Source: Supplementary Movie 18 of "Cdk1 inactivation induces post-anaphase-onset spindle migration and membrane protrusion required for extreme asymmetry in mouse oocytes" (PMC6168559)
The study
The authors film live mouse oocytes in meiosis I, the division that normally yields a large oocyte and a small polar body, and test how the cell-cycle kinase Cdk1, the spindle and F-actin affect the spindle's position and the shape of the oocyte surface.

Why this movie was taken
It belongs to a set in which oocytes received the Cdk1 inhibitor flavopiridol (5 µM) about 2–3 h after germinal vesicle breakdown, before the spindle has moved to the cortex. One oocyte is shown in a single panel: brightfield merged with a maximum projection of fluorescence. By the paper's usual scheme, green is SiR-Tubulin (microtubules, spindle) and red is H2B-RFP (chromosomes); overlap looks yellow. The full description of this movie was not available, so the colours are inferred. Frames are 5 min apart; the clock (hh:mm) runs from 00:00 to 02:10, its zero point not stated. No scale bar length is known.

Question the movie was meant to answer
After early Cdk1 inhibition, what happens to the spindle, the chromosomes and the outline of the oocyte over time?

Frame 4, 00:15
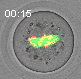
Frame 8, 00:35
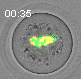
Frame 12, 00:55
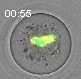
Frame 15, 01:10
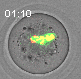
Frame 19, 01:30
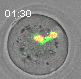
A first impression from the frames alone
The surviving microtubule bundle seems to begin at an old side projection, which may be a hidden third pole. Seen: from about 00:15 the spindle has an angular side projection carrying one chromosome. By 01:20-01:30 the spindle bends there, and the bundle left at 01:30 runs from about that corner to the leading chromatin, bypassing the blunt end. Its brightest late part (01:55-02:05) is at this trailing end. Inference: the projection may be a minor pole or organizing-centre cluster. The last stable fibres would then join this pole to the leading end, and the spindle would have been functionally tripolar. Known: mouse oocyte poles form by clustering of many acentriolar organizing centres, so extra poles are plausible in prometaphase. The notes treat projection and bundle separately.

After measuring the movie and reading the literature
Last spindle fibres meet at an old corner
In one mouse egg cell whose spindle falls apart after a cell-cycle kinase is blocked, the last fibres end at a spot that can be followed back to an earlier corner on the side of the spindle, but whether that corner is an extra pole, a displaced pole or just a bend is untested.

The deciding tests cannot be run here: there is no pole marker, no z-stack, and no second oocyte that collapses before reaching the cortex. The pattern is seen in 1 of 1 oocyte in this movie and 0 of 5 other movies, only one of which (Movie 20) is a fair comparison.

Mouse oocytes gather many acentriolar organizing centres into two poles (PMC4501430), so an extra focus in early prometaphase is plausible. Here flavopiridol was given before spindle migration and the spindle collapses. 

The geometric claim holds. After drift correction the lower corner moves smoothly through frames 8-15 and stays within about 3 px through frame 27, with no jump where the spindle corner becomes the bundle end. Before frame 8 it jitters, so 00:35 is a safer start than 00:15. A single chromosome lies about 2 px inside it until it merges with other chromatin at frame 14.

At 01:30 the fibres form a V, with arms to both chromatin masses, not one bundle that bypasses the blunt end. The authors' separate green panels of the same oocyte show the V and a spot below the chromatin at 02:05. From frame 22 the vertex is brighter than both chromatin masses; in frame 26 it reads 75, against 36, 27 and at most 11 in unrelated cytoplasm.

Some results weigh against a pole. In frames 19-21 the bundle is brightest at its middle, as an overlap bundle might be, and the peak reaches the vertex only from frame 23. The trailing chromatin approaches the vertex (8.0 to 5.1 px) before moving off (8.7 px). My blunt-end disc misses even the intact spindle, so loss of that end rests on images alone.

I favour a pole-like focus at about 45%, an elbow in a bent two-pole spindle at 35%, an overlap bundle at 15% and a depth coincidence at 5%. Corner, V and late spot are seen; pole identity, pole number and cause are inferred. The 'third pole' could equally be a displaced second pole.

Movie 20 shows only a brief off-chromatin streak. Movies 10, 17 and 19 keep remnants in the protrusion, and untreated Movie 1 has a plain two-ended spindle from about 02:30. Chromosomes do sit at pole tips in Movies 17 and 20, so the corner chromosome is neutral.

The paper pictures the structure in Supplementary Fig. 8a without discussing it in the text I read. This is a modest lead, testable with pericentrin or Cep192 imaging.

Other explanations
1. Elbow of a bent two-pole spindle whose outer fibres last longest (about 35%). For: a notch opposite the corner and a V at 01:30. Against: brightness later contracts onto the vertex. Neutral: the angle at the corner shows no clear trend (about 107-129 degrees in frames 1-18), and solidity stays 0.86-0.92 through frame 16 and falls to 0.72 by frame 19, so progressive early bending is not shown.

2. Midzone-like or antiparallel bundle whose end happens to lie at the corner (about 15%). For: mid-bundle peak in frames 19-21; it runs between two chromatin masses. Against: the late peak is at one end; the paper says no anaphase occurs with this early treatment in Movie 19. Midzone protein untested.

3. Corner and bundle at different depths (about 5%). For: maximum projection. Against: continuity from frame 8 to 27, which does not exclude it.

4. Noise, drift or display artefact: rejected as sole cause. The vertex is 4-8 times unrelated cytoplasm in frames 24-27, and the separate green panels show the V and the late spot.

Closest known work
PMC6168559 (source, opened in part): same oocyte; V and late spot pictured in Supplementary Fig. 8a, uncommented.

PMC4501430 (nearest outside paper that I opened, keyword passages plus abstract): mouse oocytes fragment many acentriolar MTOCs and regroup them into two poles, so an unmerged focus is plausible. It differs: no flavopiridol or tripolar passage was returned. Left as possibly new: in one oocyte, an off-axis spot is the last to hold microtubules after CDK1 inhibition.

PMC4319955 (opened, keyword passages): PLK1 at MTOCs, and 1 µM flavopiridol around nuclear envelope breakdown; the passages do not describe spindle disassembly.

PMC5797964 (opened by keyword, no match; abstract seen): MTOCs are sorted and clustered before pole formation.

PMC8136435 and PMC6168266 (search abstracts only, not opened): multipolar spindles in oocytes from aged mares; Plk4-driven MTOC fragmentation in mouse oocytes.

My limited open search found no paper describing this disassembly pattern.

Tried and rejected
Whole-cell circle fit as reference: fails from frame 23 (radius about 25-27 px in most later frames), replaced by granule drift correction. A check tip at frame 23: outlier, dropped. Stable corner at 00:15: not claimed, tip jitters in frames 4-7. Blunt-end loss by disc intensity: withdrawn, the disc misses the intact spindle too. Early bending shown by angle or solidity: withdrawn, no clear trend. 'Chromatin only moves away from the vertex': withdrawn, distance shrinks to frame 23 before it grows. Noise and drift as sole cause: rejected. Early pole foci: unreadable at the display ceiling.

